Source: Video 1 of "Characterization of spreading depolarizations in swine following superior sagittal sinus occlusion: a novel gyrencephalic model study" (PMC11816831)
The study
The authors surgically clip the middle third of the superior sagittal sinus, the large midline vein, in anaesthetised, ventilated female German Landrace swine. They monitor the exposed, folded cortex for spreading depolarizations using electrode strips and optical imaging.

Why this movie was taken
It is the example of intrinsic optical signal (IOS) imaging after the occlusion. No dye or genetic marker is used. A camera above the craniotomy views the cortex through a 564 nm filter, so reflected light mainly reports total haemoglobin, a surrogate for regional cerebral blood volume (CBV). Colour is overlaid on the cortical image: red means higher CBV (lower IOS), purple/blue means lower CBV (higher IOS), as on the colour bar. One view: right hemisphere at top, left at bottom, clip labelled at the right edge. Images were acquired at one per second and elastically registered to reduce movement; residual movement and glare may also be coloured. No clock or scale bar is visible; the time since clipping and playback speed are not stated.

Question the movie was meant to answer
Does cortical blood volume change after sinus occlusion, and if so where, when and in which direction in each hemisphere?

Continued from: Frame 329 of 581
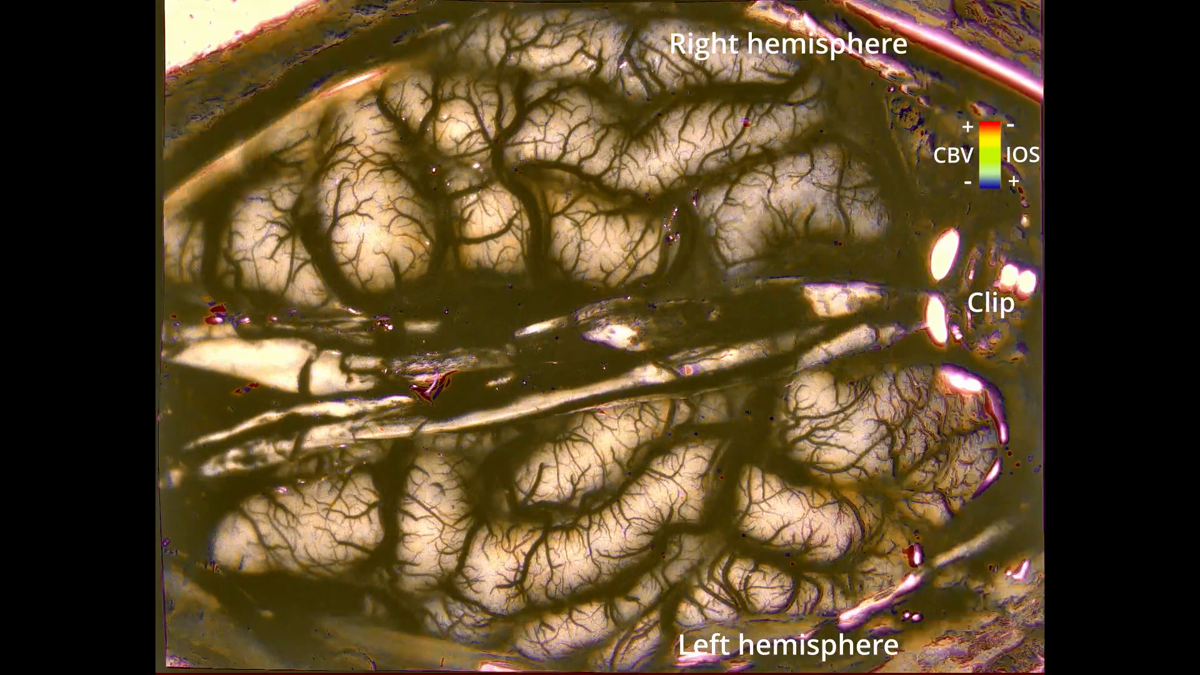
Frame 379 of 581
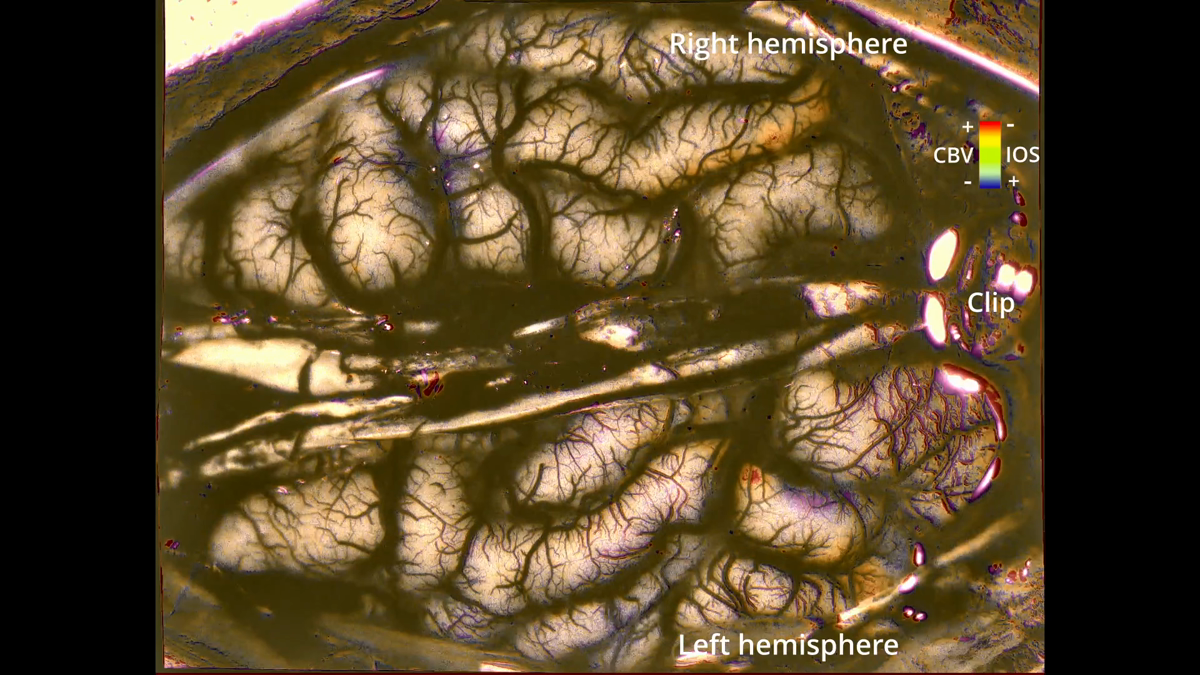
The left gyrus just lateral to the one nearest the clip now goes through what looks like its own spreading depolarization. Hyperaemia begins along its edge facing the clip gyrus, where the sulcal rise had appeared, grows into a strong patch, then travels along that edge away from the clip, while the tissue it leaves falls below reference. A milder rise moves to the opposite side of the gyrus, and tissue farther lateral also fills, then partly reverses. Depolarization may have crept through the hidden sulcal walls from the first gyrus, although a new origin is equally possible. The clip gyrus shows only motion at vessel edges.

On the right, raised volume strengthens along the long gyrus bordering the clip gyrus, whose low-volume haze clears. The most lateral gyrus loses volume strongly and then recovers. No hyperaemic front comes before this fall; the slow, stationary rise around its vessels had faded well beforehand, so the cause is unclear. Low volume also appears around sulcal vessels among the farther gyri, near the earlier faint rise. This modestly favours a weak depolarization there, although so mild and late a fall could also be venous redistribution.

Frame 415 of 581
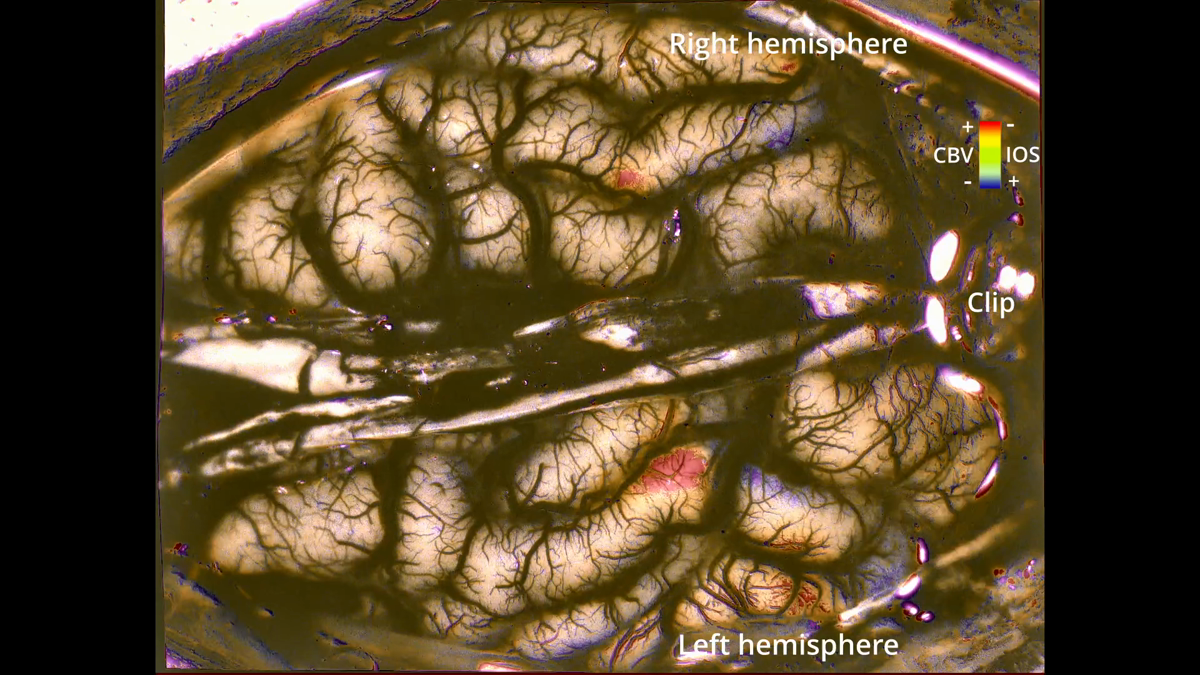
Depolarization now appears to spread from gyrus to gyrus on the left. As the hyperaemic focus leaves the gyrus lateral to the clip gyrus, the facing tip of the long gyrus across the sulcus begins to fill, and its patch enlarges away from the clip. Grey matter is continuous through sulcal walls, so neurons and glia could carry one wave there out of view, although the short delay also allows separate branches to surface. The low-volume wake follows along the first gyrus's edge, deepens, then weakens. Farther lateral, hyperaemia moves into the neighbouring gyrus while the tissue behind it loses volume, probably as arterioles constrict.

The right long gyrus bordering the clip gyrus also shows a wave, which leaves in two directions: raised volume travels away from the clip and narrows to a focus, and it also moves to the gyrus's lateral tip at the clip end. Low volume follows both from the tissue first filled. Just after the tip fills, a small hyperaemic spot appears on the facing bank of the most lateral gyrus, so the wave probably crossed beneath that sulcus too. Low volume around the farther sulcal vessels fades, so tone there is recovering. The left clip gyrus shows only motion.

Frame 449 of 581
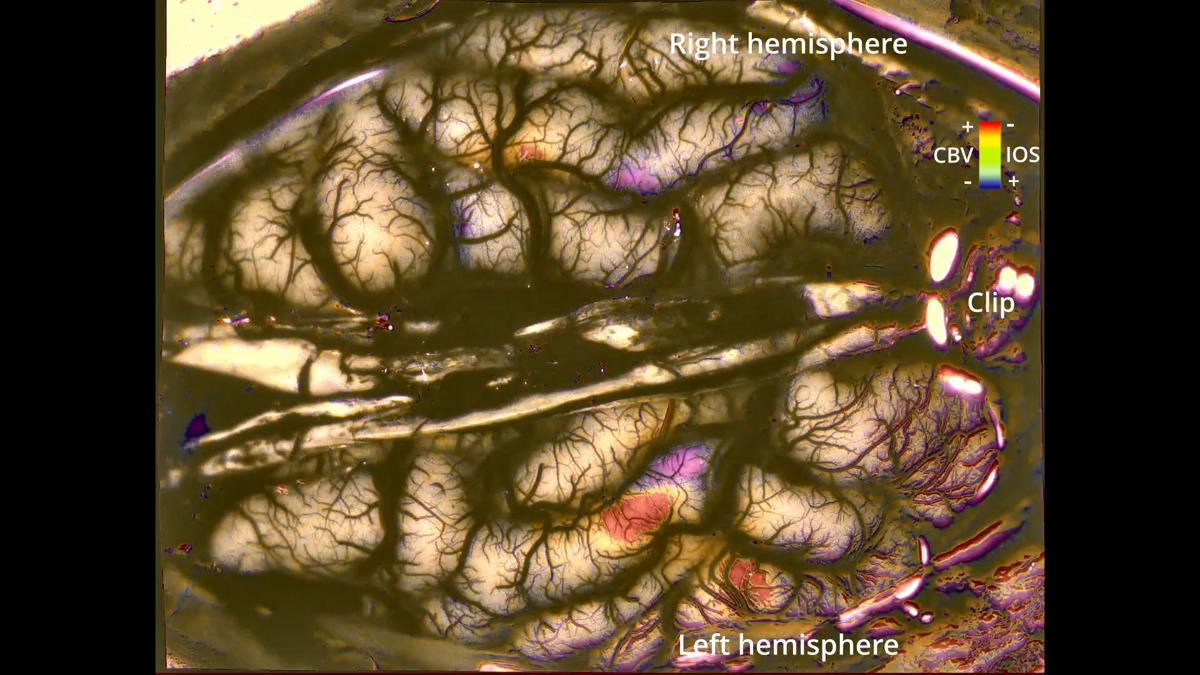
The left hemisphere now carries two depolarization-like fronts at once. In the long gyrus, hyperaemia advances away from the clip and outward, while the tip where it surfaced falls below reference in a deepening wake. In the more lateral gyrus, hyperaemia fills much of the visible crown, then clears from its clip-facing side. These may be branches of one wave joined through sulcal grey matter, since both follow the gyrus between them, whose low volume recovers as arterioles probably relax.

On the right, the focus in the long gyrus fades and the same tissue reverses to low volume. A new hyperaemic focus appears farther from the clip along that gyrus, so the wave probably continued through the hidden sulcal wall, although a separate origin is possible. At the clip end, low volume deepens at the gyrus's lateral tip, and then the spot on the facing bank of the most lateral gyrus also gives way to low volume. The two banks thus constrict in the order they filled, strengthening the case for one wave crossing between them. Low volume emerges in the small gyrus without visible hyperaemia, so its cause stays open. The left clip gyrus shows only motion.

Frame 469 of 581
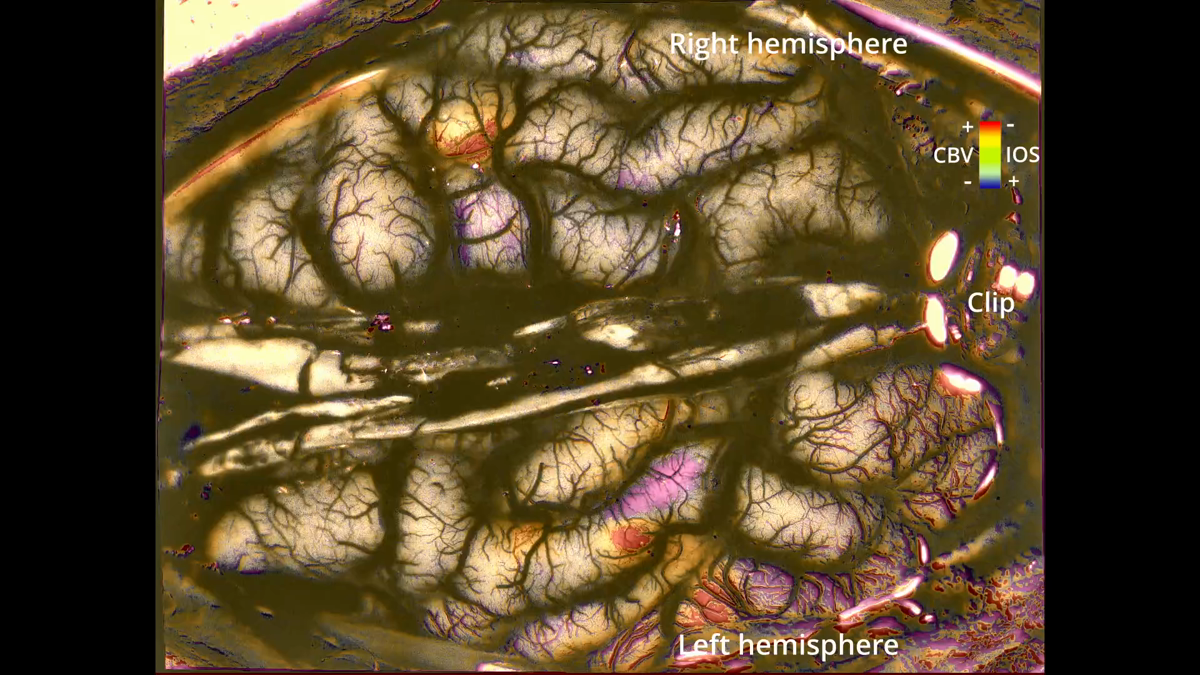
Both hemispheres continue to carry fronts away from the clip, each trailed by tissue that loses blood. On the right, hyperaemia fades at the last focus while a new patch fills just across the large sulcal vessel and then enlarges and strengthens. Because the two overlap briefly on either side of the vessel, one depolarization passing through the grey matter beneath it now seems likelier than a separate origin. The low-volume tissue nearer the clip is recovering, as arterioles probably relax. In the small neighbouring gyrus, low volume spreads across the crown, still without a visible hyperaemic front; a wave hidden in the sulcus or constriction alone could explain it.

On the left long gyrus, the low-volume wake widens outward, squeezing the hyperaemia into a small remnant at the outer sulcal edge. A faint second focus appears farther along, perhaps where the wave is resurfacing. In the more lateral gyrus, hyperaemia shifts away from the clip and its former site falls below reference, strengthening the case for depolarization there.

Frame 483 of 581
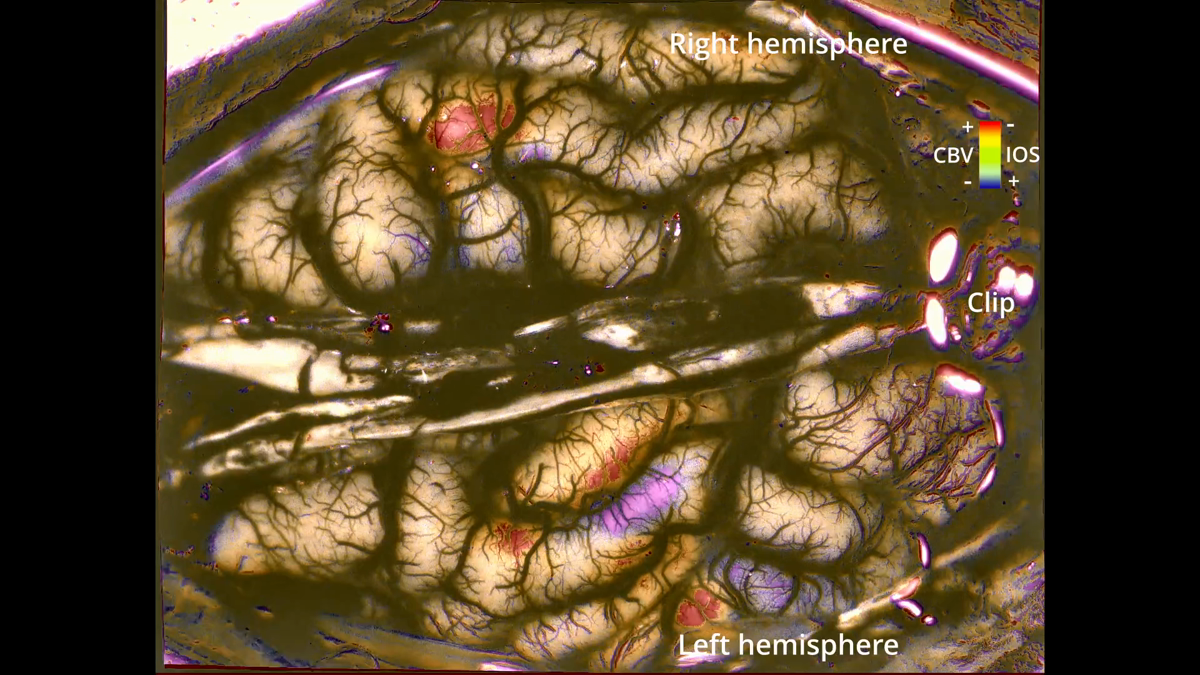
Depolarization on the left now seems to reach another gyrus. Raised volume emerges along the edge of the gyrus nearer the midline that faces the long gyrus's low-volume wake across a sulcus. Facing banks filling in sequence fit a wave carried through hidden sulcal grey matter, although a separate origin remains possible. In the long gyrus, the outer hyperaemic remnant clears while the faint second focus strengthens, so the wave probably is resurfacing there; the wake shifts the same way as its clip end recovers. In the more lateral gyrus, hyperaemia shrinks at the far side and low volume consolidates behind it.

On the right, the patch across the large vessel moves away from the midline and its medial edge clears, while low volume reaches the near side of that vessel, as if constriction follows the same path. The small gyrus recovers, and a little low volume appears on the facing edge of its neighbour, again without a visible hyperaemic front; hidden spread or local constriction could explain it. The left clip gyrus shows only motion.

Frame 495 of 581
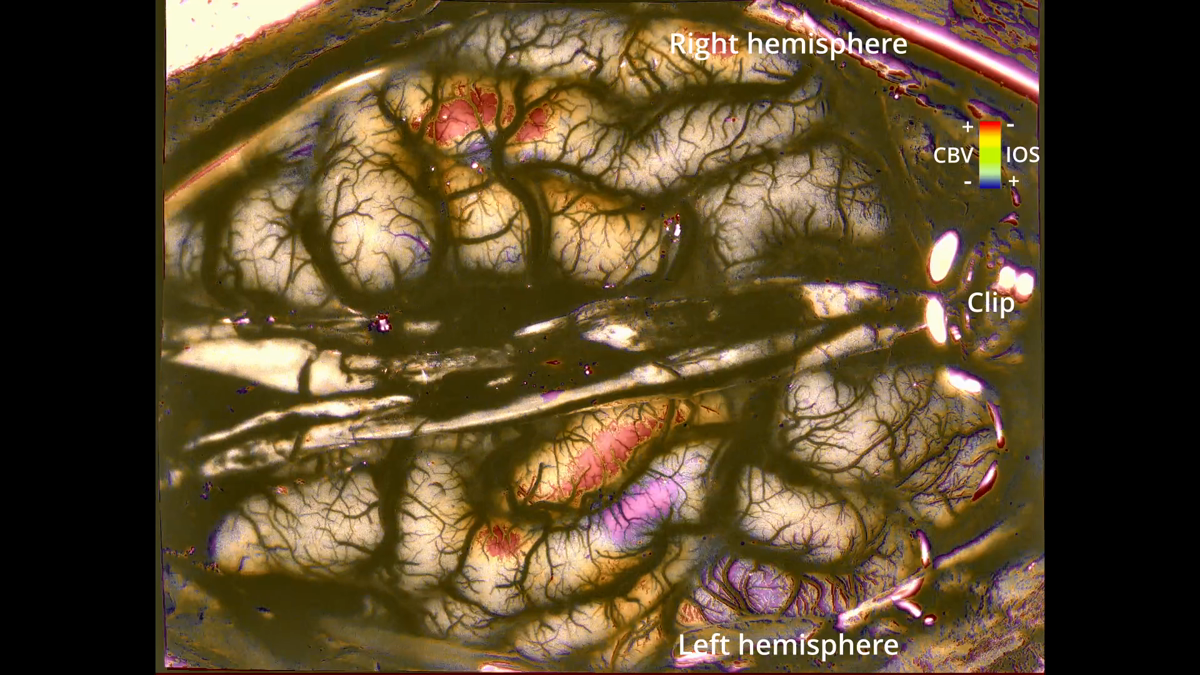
On the right, the depolarization now looks like an arc with a constricting core. Hyperaemia spreads laterally and gains a second lobe on the clip side of the branching vessel, while tissue at the arc's medial edge falls below reference. This fits neurons and glia carrying one wave beneath the vessel, with arterioles probably constricting where it arrived first. The small gyrus and its clip-side neighbour pass from low to raised volume, most strongly along the neighbour's bank facing the core, so the wave may be surfacing there through sulcal grey matter. On the most lateral gyrus, a hyperaemic patch strengthens in the clip half, beside the earlier spot, as slight low volume appears behind it. Its cells may be carrying another wave.

On the left, the gyrus nearer the midline fills quickly: its edge strip becomes a strong band along the gyrus and widens onto the crown. This favours a depolarization surfacing from the sulcus over local vessel filling, though no wake has formed. In the long gyrus, the second focus edges away from the clip while the low-volume zone persists. In the more lateral gyrus, hyperaemia nearly disappears as low volume extends toward that margin. The left clip gyrus again shows motion, not a wave.

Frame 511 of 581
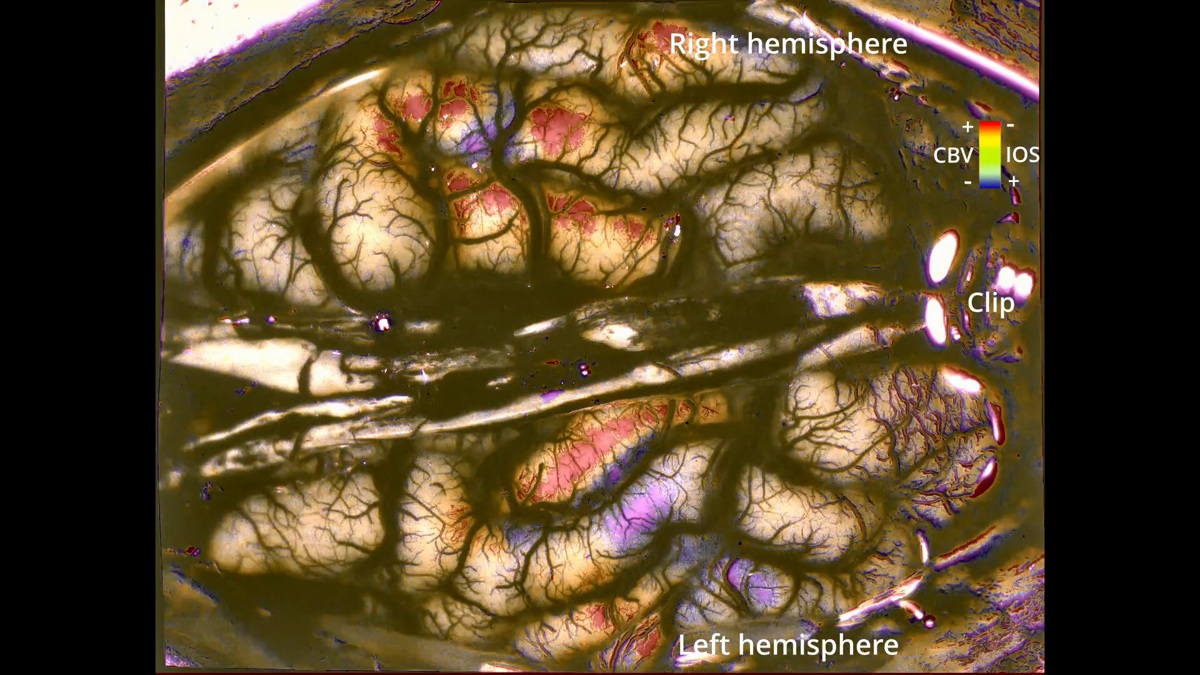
On the right, the depolarization now appears to radiate around a constricting core. The hyperaemic arc splits into patches that move away from the clip and onto the adjoining gyrus, while its clip-side lobe enlarges and low volume deepens between them. Across the sulcus, the small gyrus and its clip-side neighbour fill strongly along the edges facing that core. This favours a wave surfacing through sulcal grey matter over drift or rebound. Both had recently shown low volume, but without a hyperaemic front, so whether their cells had depolarized before is unknown. On the most lateral gyrus, hyperaemia moves away from the clip and faint low volume follows at the clip end, the order expected of a travelling wave.

On the left, hyperaemia spreads across the crown of the gyrus nearer the midline, and its sulcal edge, reached first, falls below reference. This supplies the missing wake and supports depolarization there. The long gyrus's second focus fades, leaving mild low volume nearby. Beyond the more lateral gyrus, new hyperaemic patches appear in outer tissue, perhaps the same wave continuing, although vessel-edge motion blurs them.

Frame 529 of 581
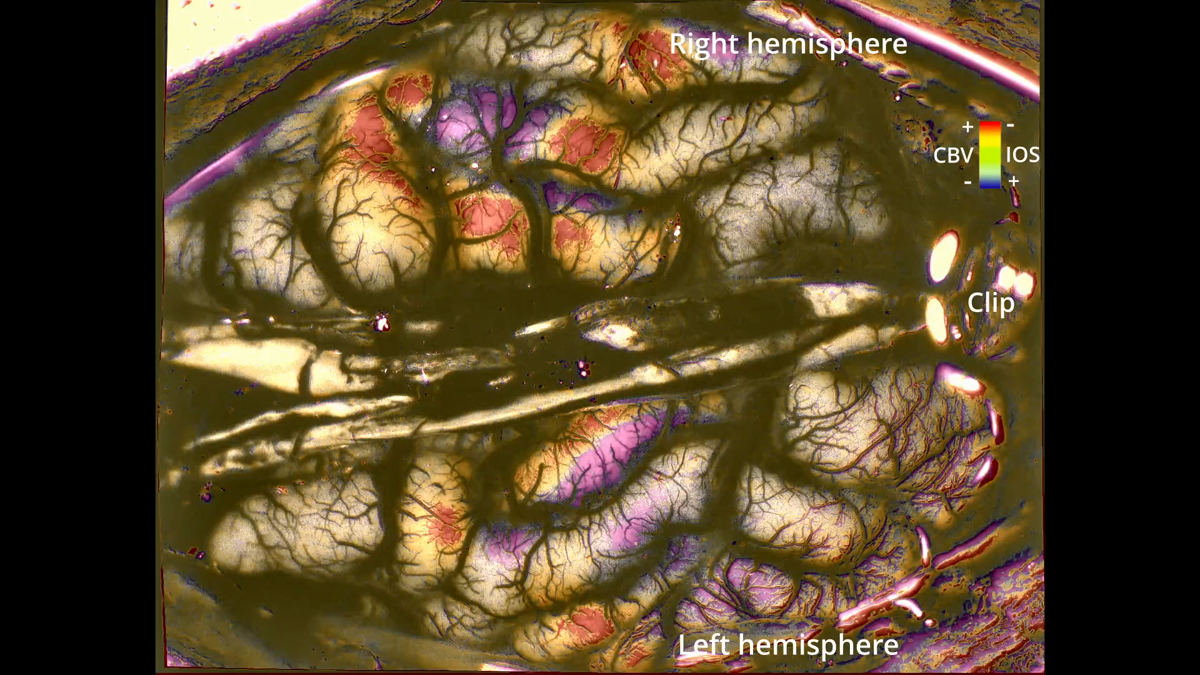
On the right, one depolarization now seems to radiate in several directions from a shared core. Low volume deepens and spreads across the core, while hyperaemia moves outward: toward the clip on one side, and on the other onto the large gyrus farther away, where it extends along the sulcal edge toward the midline. In the small gyrus, hyperaemia moves from the edge onto the crown. Its clip-side neighbour loses blood along the edge that filled first, supplying a wake that strengthens the case for a wave surfacing from the sulcus. The most lateral gyrus carries a separate front: its patch grows and moves away from the clip, and a distinct low-volume wake forms on the clip side, so vessels there probably constrict behind a depolarization too.

On the left, constriction probably sweeps across the gyrus nearer the midline, confining hyperaemia to its medial margin. The long gyrus loses blood where its second focus faded, and a new focus strengthens in the next gyrus away from the clip, probably reached through hidden grey matter. The long gyrus's older low volume weakens, as vessels there recover. The outer hyperaemia also consolidates away from the clip, favouring a travelling wave over motion.

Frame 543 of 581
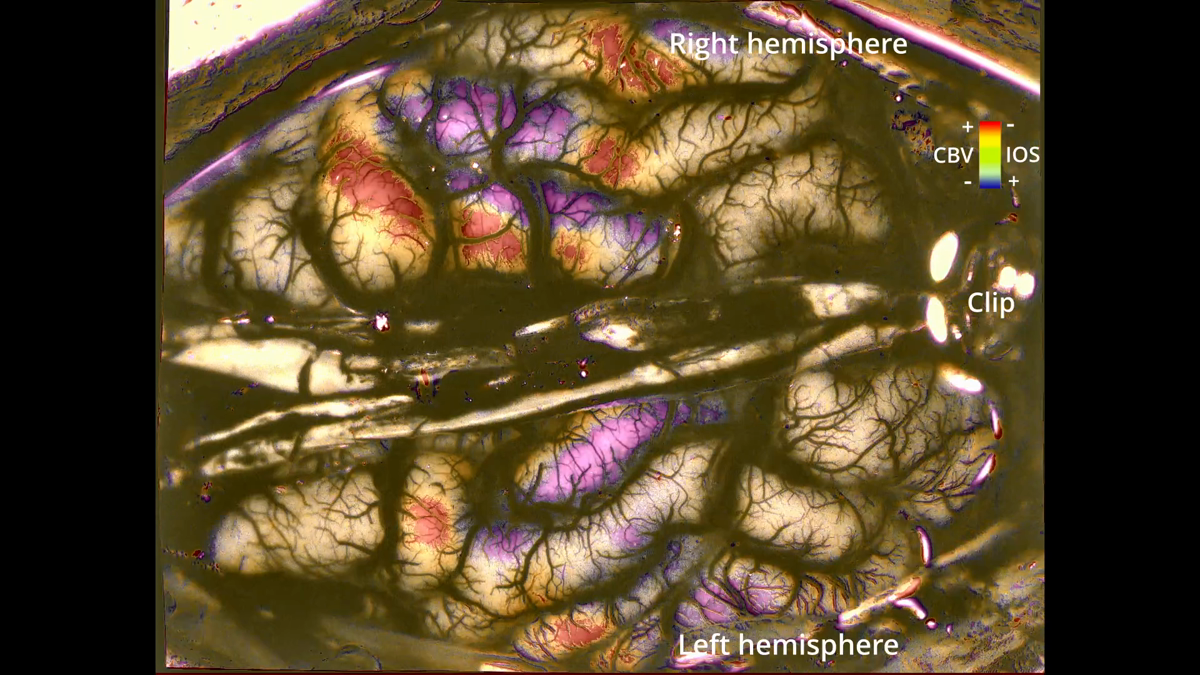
The right-hemisphere wave keeps radiating, and constriction now follows it into nearly every gyrus it entered. Low volume widens from the core onto the small lateral lobe that was hyperaemic, while on the large gyrus farther from the clip the lateral end clears and hyperaemia sweeps toward the midline. In the small gyrus, the edge facing the core falls below reference, supplying the wake it lacked, and its neighbour's hyperaemia shrinks to a medial remnant. Fronts and wakes that spread outward across separate gyri favour depolarization carried through sulcal grey matter over venous congestion, with arterioles probably constricting where cells depolarized first. On the most lateral gyrus, the patch moves still farther from the clip with its wake following, so its separate wave continues.

On the left, constriction probably finishes crossing the gyrus nearer the midline: its last hyperaemic margin disappears and the crown is low throughout. The long gyrus recovers further. The focus beyond it persists with little advance, and the outer hyperaemia contracts slightly.

